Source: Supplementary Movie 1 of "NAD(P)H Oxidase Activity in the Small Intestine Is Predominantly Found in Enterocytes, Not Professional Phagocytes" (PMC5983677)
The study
The authors use two-photon microscopy in living, anaesthetised mice to look at the small intestine from its luminal side, and measure the fluorescence lifetime of the natural coenzyme NAD(P)H to study metabolism and NADPH oxidase activity in epithelial and myeloid cells.

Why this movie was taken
It is part of the description of the imaging method; no stimulus is mentioned for it, and it shows ordinary fluorescence, not lifetimes. A loop of duodenum or proximal jejunum of a CX3CR1-GFP mouse was opened, laid flat on a stage at 37 °C and covered with agarose. Green: GFP in CX3CR1-expressing cells, which the paper calls resident macrophages of the lamina propria (the tissue under the epithelium). Red: rhodamine dextran injected into the blood. Blue: CMAC dye, used to label the epithelium. The paper describes a 3D time-lapse of a villus. Single panel; printed clock 0:00:00 to 1:00:00, read as one hour, so about 30 s per frame (121 frames). Scale bar 60 µm.

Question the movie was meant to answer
What do the labelled cells, the blood vessels and the surrounding tissue do over time in a villus imaged this way?

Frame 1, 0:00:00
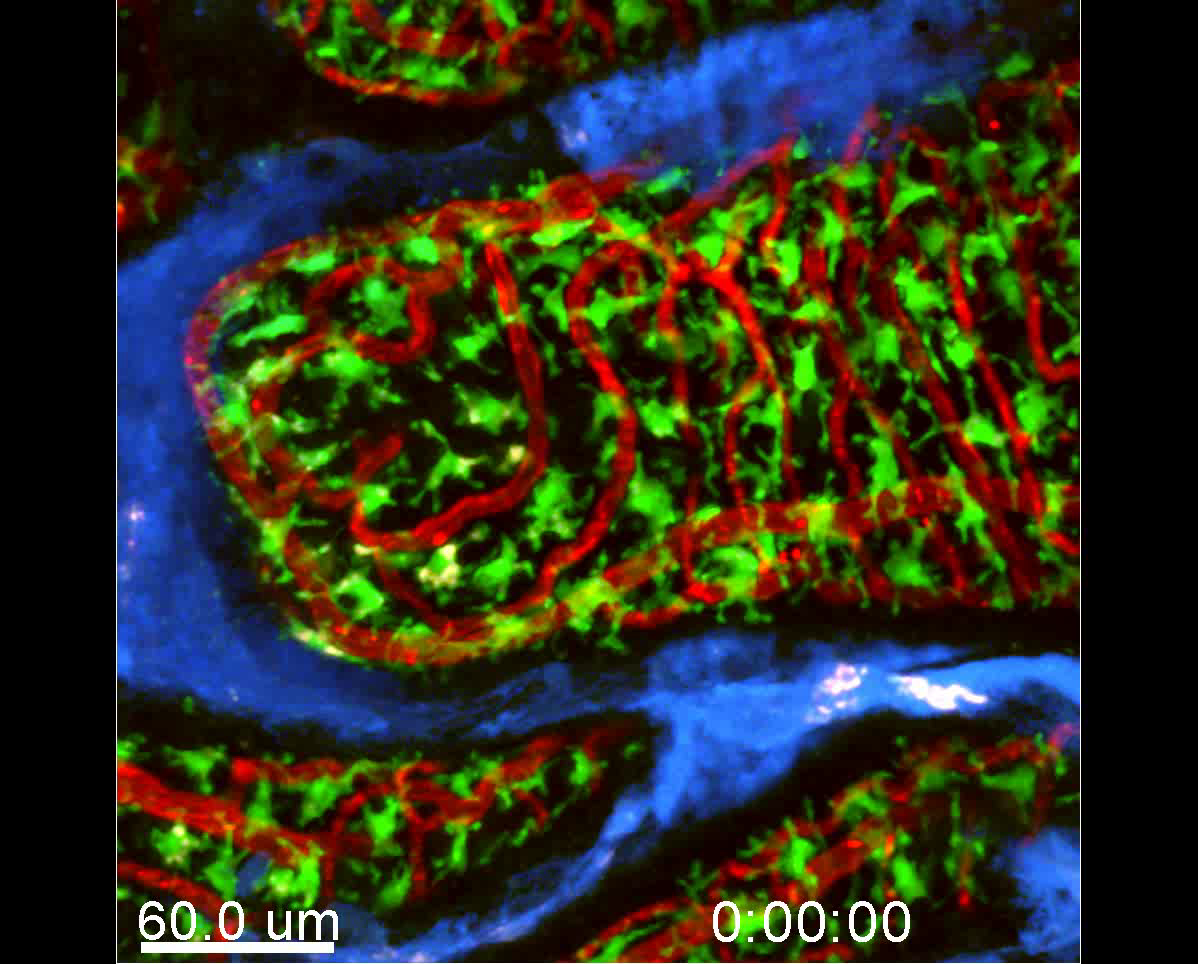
The villus is a finger of absorptive mucosa: an epithelial sheet takes up nutrients, and the lamina propria beneath it holds the capillaries that carry many of them away, along with a dense population of resident macrophages. In other work intestinal CX3CR1 macrophages form a sessile network closely applied to the mucosal vessels (PMC7067862). With no stimulus given, the hour tests whether the macrophages migrate or only move their processes, and whether blood flow and tissue structure survive the preparation.

At the start, the villus looks intact and perfused. Rhodamine dextran fills broader vessels along the margins and a ladder of thin capillaries between them, with loops near the tip; the spaces between vessels stay dark, so there is no obvious leak. GFP-bearing macrophages fill the stroma as separate, branched cells, many touching or lying close to capillaries, a form typical of resident cells rather than rounded, clustered ones. A few contain pale granules that register in the GFP, dextran and CMAC channels alike, which makes broadly autofluorescent lysosomes likelier than ingested dextran alone. CMAC surrounds the villus without resolving cell outlines, and along the flank a dark band about one epithelial cell high separates it from the stroma, so part of this signal may be dye in mucus or lumen. One frame cannot show flow or motility.

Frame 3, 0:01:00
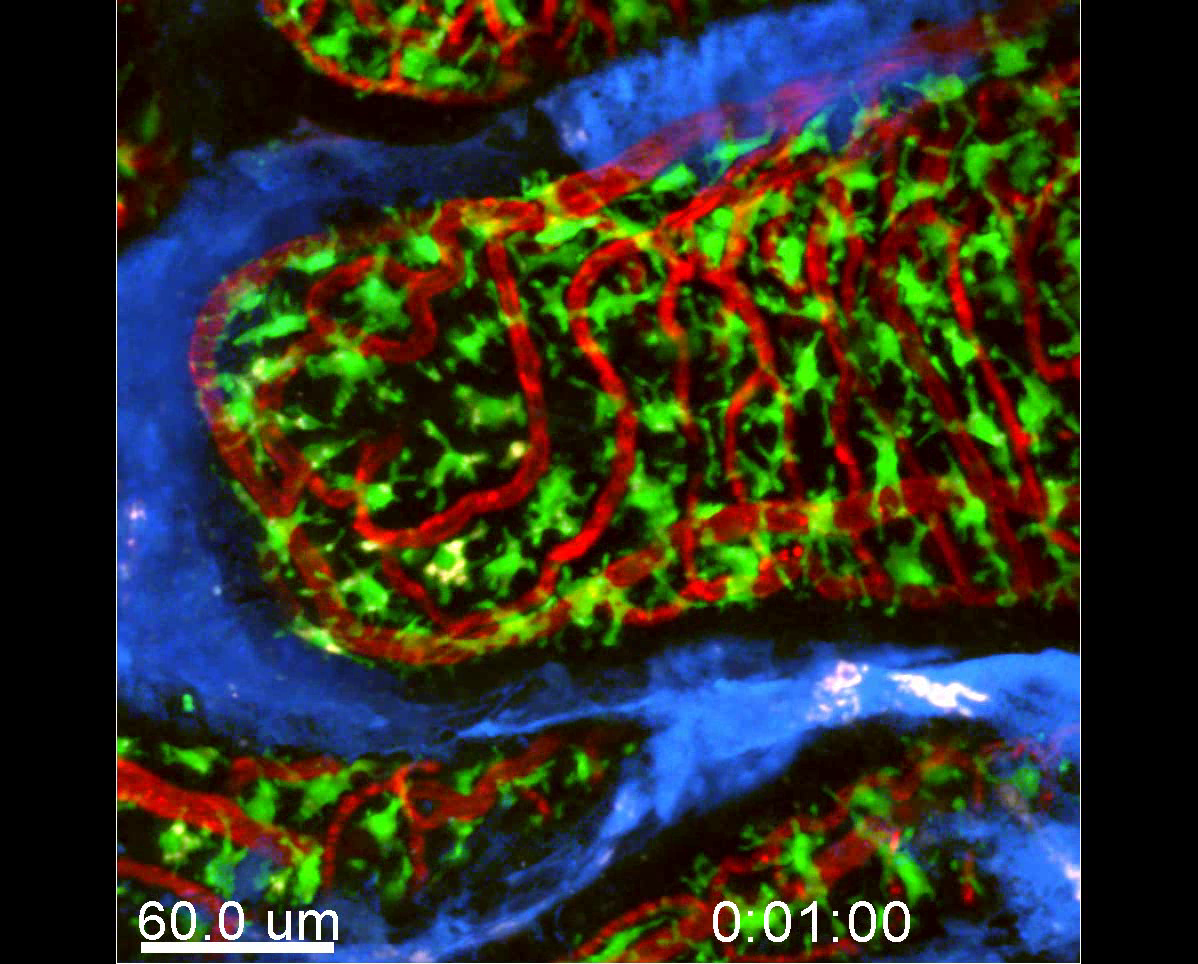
The villus is shifting or tilting slightly as a piece of tissue, while its macrophages hold their positions. Along one flank toward the base, a broad marginal vessel comes progressively into view over the minute, and GFP-bearing macrophages and capillaries beside it appear or change position with it. Reperfusion alone would fill vessels but would not bring cells along, so the imaged depth has probably changed through residual gut-muscle contraction, settling under the agarose or drift. In the adjacent villus, CMAC-labelled material now overlaps macrophages and vessels, which fits the same depth change better than dye entering the stroma.

Nearer the tip, the macrophages keep the same neighbours and branched outlines, including the cell with pale granules, so none has clearly migrated. The capillaries retain their dextran and the stroma between them stays dark, so their walls still hold the tracer. Brightness varies along the vessels, possibly as passing blood cells displace dextran-filled plasma, but 30 s sampling cannot show flow.

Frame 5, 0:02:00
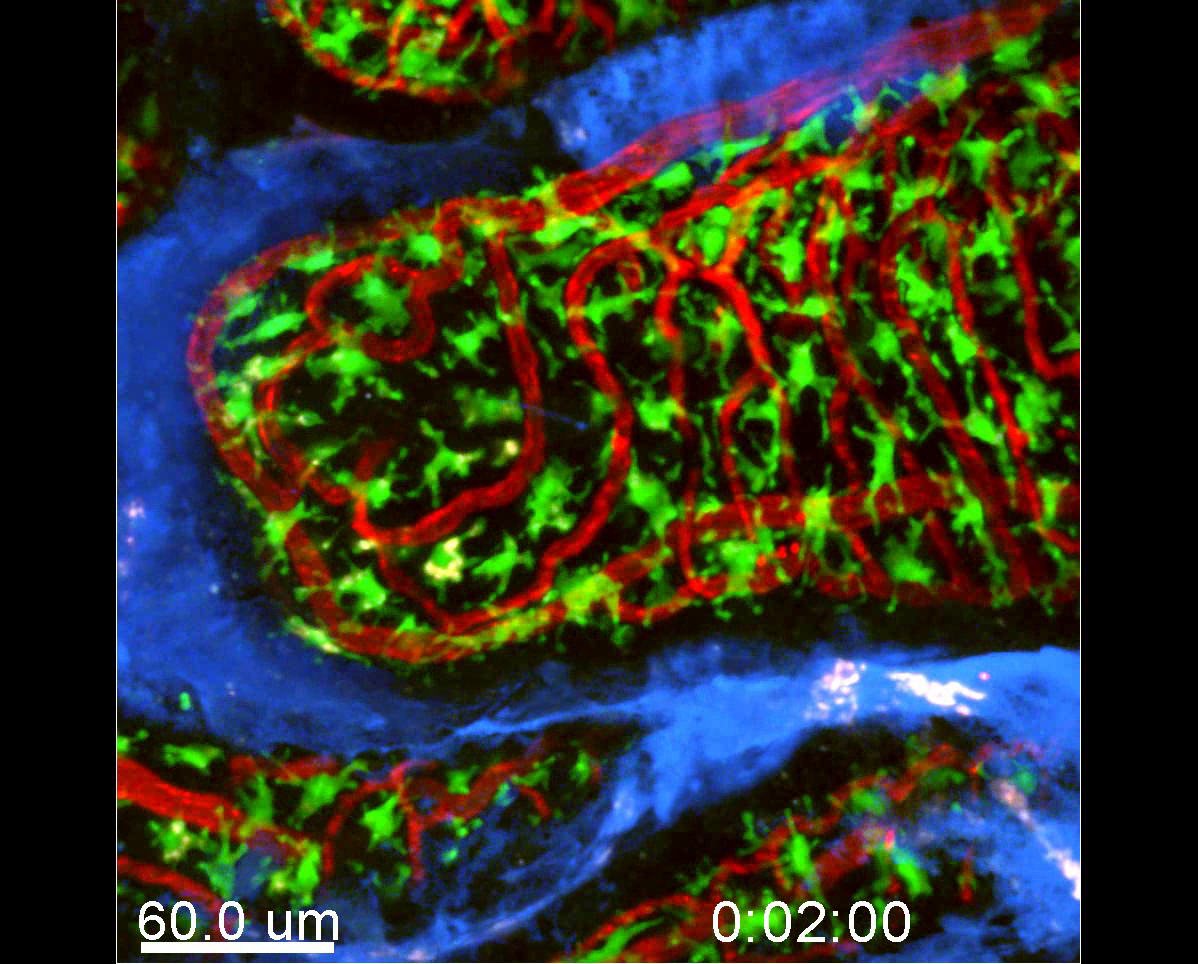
Blood is probably moving through the villus. The vessel walls hold their course while the dextran pattern inside them is reshuffled: bright flecks appear in the marginal vessel at the tip and are gone 30 s later, and a bright stretch of one crossing capillary fades. Stagnant plasma should keep its pattern, so changing plasma and blood-cell content is the likelier cause, though speed and direction cannot be read. In contrast, two round, dextran-bright bodies about 3 µm across stay beside the lower marginal vessel, so they are not free in flowing blood; they may be dextran held in a cell.

The macrophages around the mid-villus capillaries remain anchored, with only slight changes in fine processes. Toward the base, the broad marginal vessel fills in further as nearby cells and capillaries shift together, again favouring tissue movement. A faint CMAC-labelled strand also becomes clearer across the stroma, perhaps surface mucus brought into the imaged depth. The interstitium shows no dextran haze.

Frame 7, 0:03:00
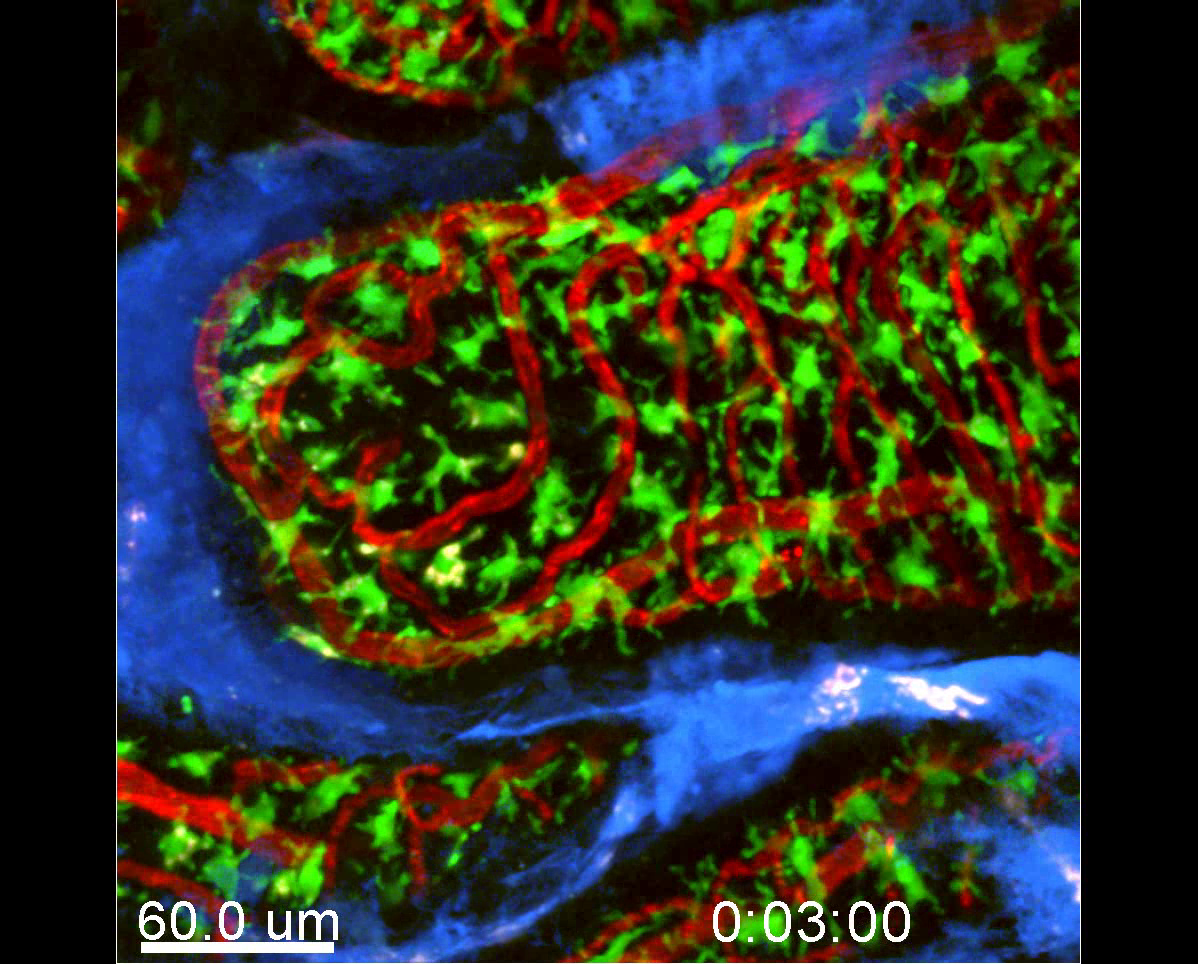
The whole preparation is rocking rather than drifting one way. The broad marginal vessel near the base, which had been filling into view, dims through this minute, and several capillaries along the opposite flank near the base dim with it. CMAC-labelled material over the adjacent villus clears by more than half at the same time. Neighbouring macrophages also change appearance, so a new imaged depth explains this better than vessel closure, though a local drop in plasma content could contribute. The villus slips sideways across its long axis, about 2 µm in the tip half and 1 µm near the base, with little movement along its length. The luminal CMAC material shifts about 1 µm the same way, so much of this belongs to the whole preparation; breathing, residual gut-wall contraction or slow stage movement could drive it.

The faint CMAC strand across the stroma has disappeared, which fits a surface strand leaving the imaged depth rather than dye spreading inward. The two dextran-bright bodies remain beside the lower marginal vessel, supporting retention there. Macrophages keep their neighbours, and the stroma still shows no dextran haze.

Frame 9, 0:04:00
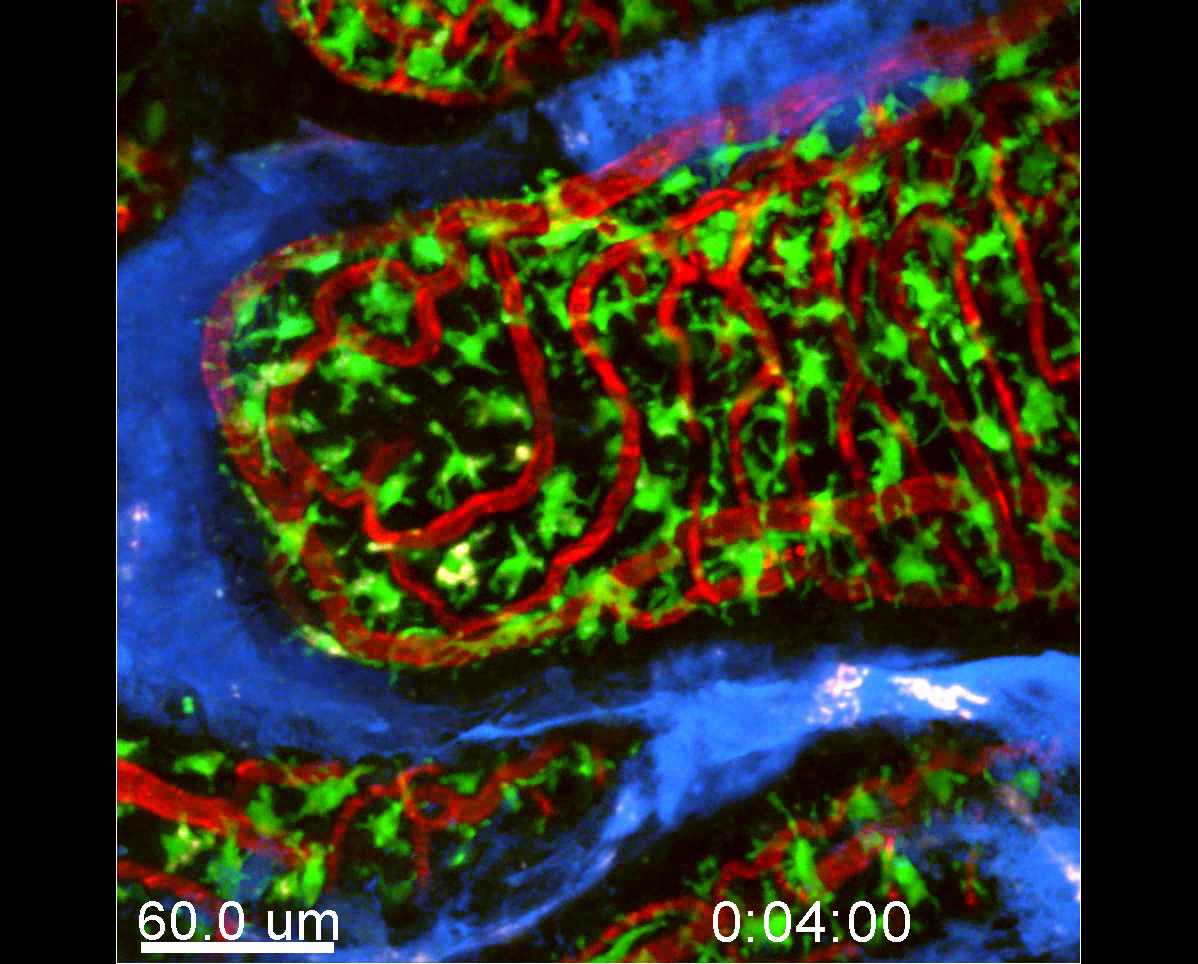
The villus now shortens or tilts, and the tip leads. Over the minute, the star-shaped macrophage and its granule-bearing neighbour slide about 3 µm toward the base in two similar steps and the capillary loops in the tip about 2 µm, while tissue nearer the base moves 1–1.5 µm. The bright luminal material beside the villus shifts only about 0.5 µm, so stage drift cannot explain most of this. Gut-wall movement may be tilting the villus. Alternatively, the smooth muscle strands known to run through villus cores may be pulling it shorter, but muscle is not labelled here.

The macrophages are carried along with their neighbours and only fine processes differ, so this is tissue movement rather than migration. The two dextran-bright bodies also travel with the stroma, further supporting retention there.

The tip loop now carries brighter dextran, while a short capillary branch inside the tip fades and a capillary near the base becomes clearer. These changes probably combine altered imaging depth with changing plasma content. The stroma remains dark, with no sign of leak.

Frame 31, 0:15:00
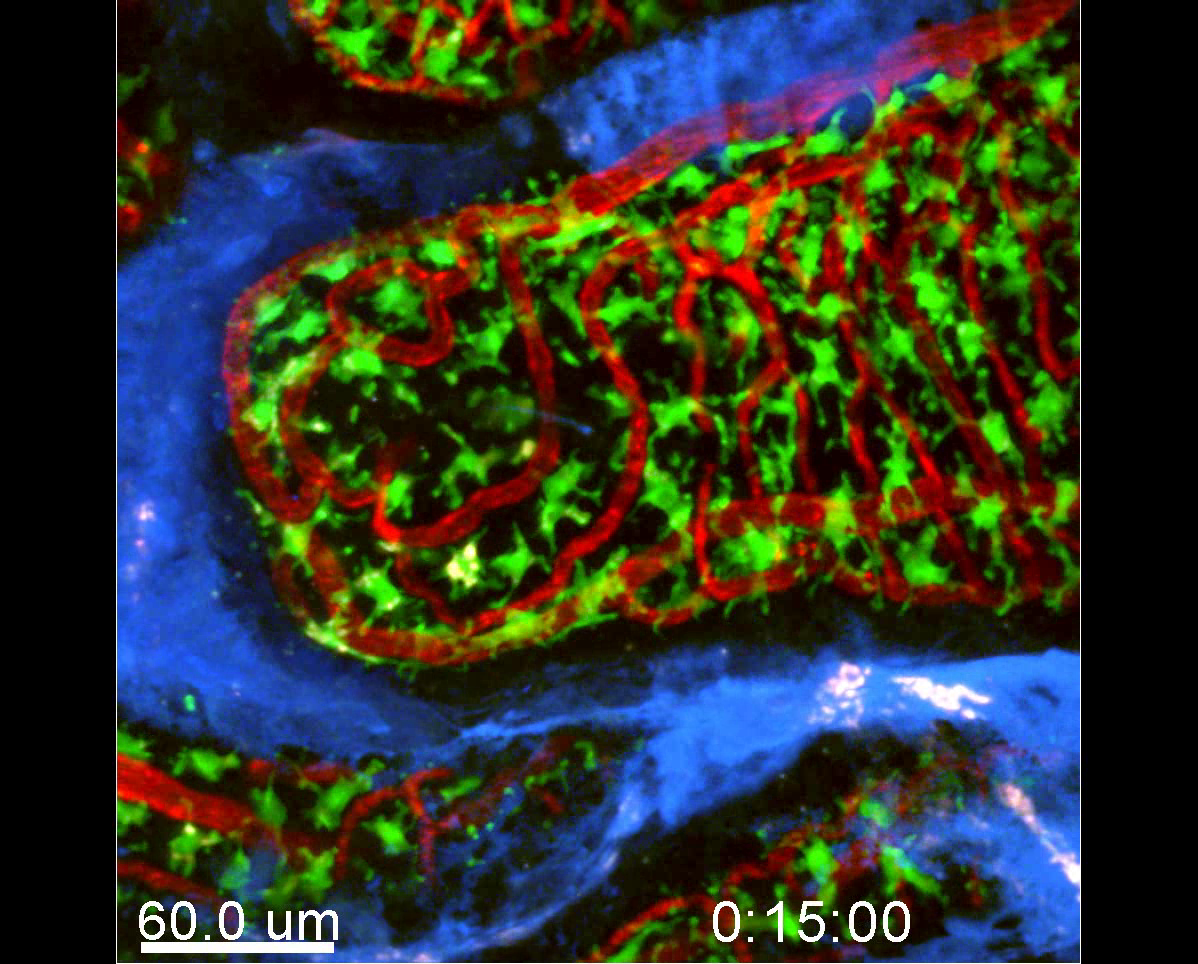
The preparation wobbles with a slow rhythm. CMAC over the adjacent villus, the CMAC wisp in the epithelium-high dark band and dextran in the broad marginal vessel brighten and fade together about every 4 minutes, peaking near 5:30, 9:30 and 13:30, and the luminal material pulses and shifts with them. Change shared by lumen and tissue points to the imaged depth, so neither dye uptake nor vessel closure is needed. Breathing sampled too slowly, stage movement or gut-wall contraction could drive it.

The tip's outer margin also retreats and recovers: it lies about 3 µm from its starting position at 6 minutes, 10 µm at 10 and 7 µm at 12, then slips another 2–3 µm between 14 and 15. Structures inside the tip have moved mostly 2–4 µm since 4 minutes and the base 1–2 µm, so any shortening is slight.

Around 9–10 minutes the crossing capillary nearest the tip loops loses about a quarter of its dextran signal and recovers by 11, while the next capillary stays bright; passing red cells probably displaced plasma. Macrophages remain rooted beside the same capillaries, including the granule-bearing cell. Near the lower marginal vessel, fine processes still frame a dark round space, perhaps an unlabelled cell, and dextran-bright bodies persist. The stroma stays dark.

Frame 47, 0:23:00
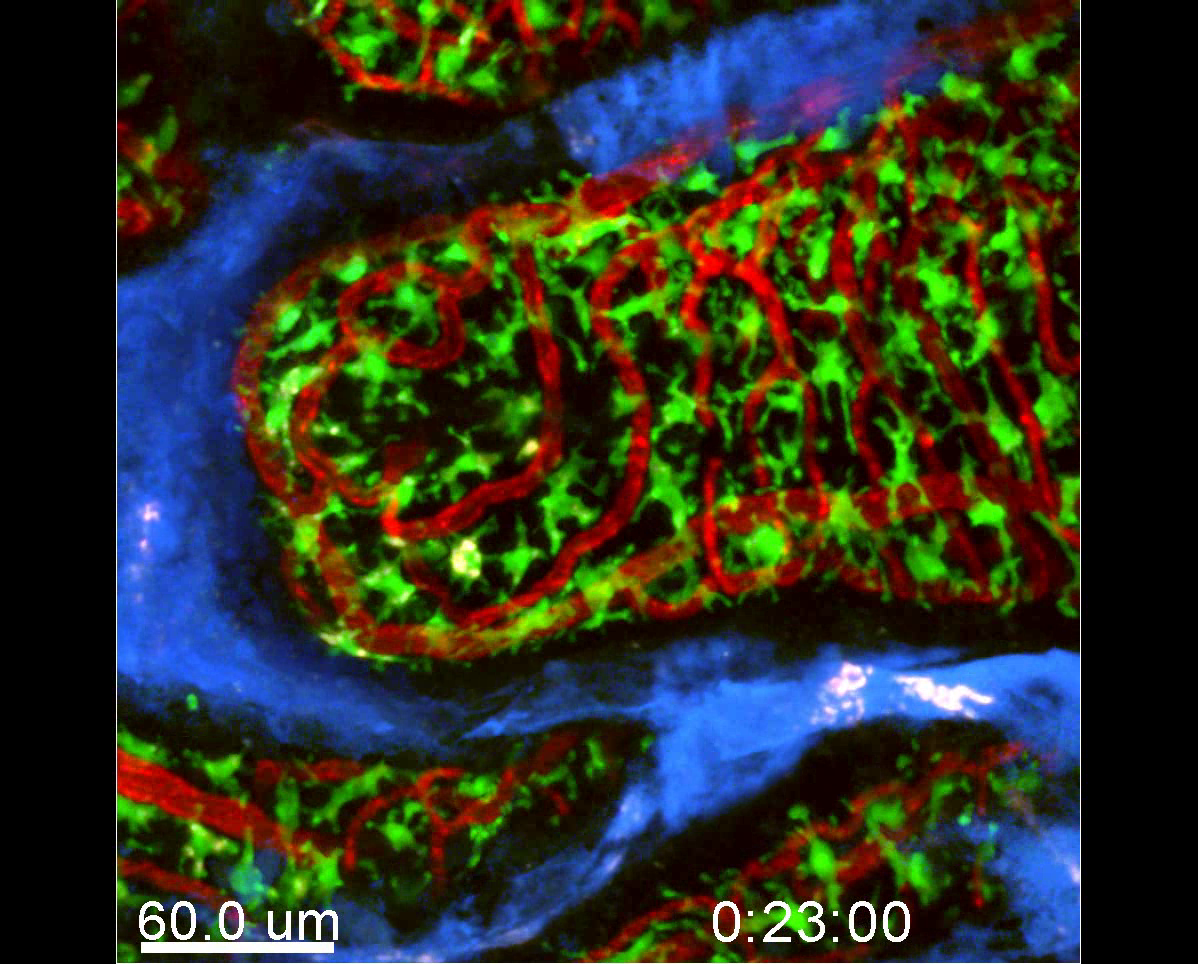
The resident macrophages are remodelling their shape while staying in place. In the granule-bearing cell, pale granules already lay around parts of a GFP-bright centre in the first minutes and were irregularly spread at 15; between about 16 and 23 minutes they draw into a compact, nearly closed rim, beside the same star-shaped neighbour. The total granule area hardly changes, so this is rearrangement rather than new uptake or digestion. Movement of lysosome-like compartments or retraction of processes could do this, though a slightly different viewing depth may contribute. Between two capillaries near the tip, fine processes outline an elongated dark space around 21 minutes, then open again, as surveying or contact with unlabelled cells would do.

The tissue is still moving. The tip lies about 4 µm nearer the base and basal tissue about 2 µm. CMAC over the adjacent villus and dextran in the broad marginal vessel continue to brighten and fade together about every 4 minutes; at 23 minutes both are low, and cells and capillaries in the adjacent villus reappear, supporting depth change rather than damage in their earlier loss. Capillaries remain filled and the stroma dark, so their walls still retain dextran after 23 minutes.

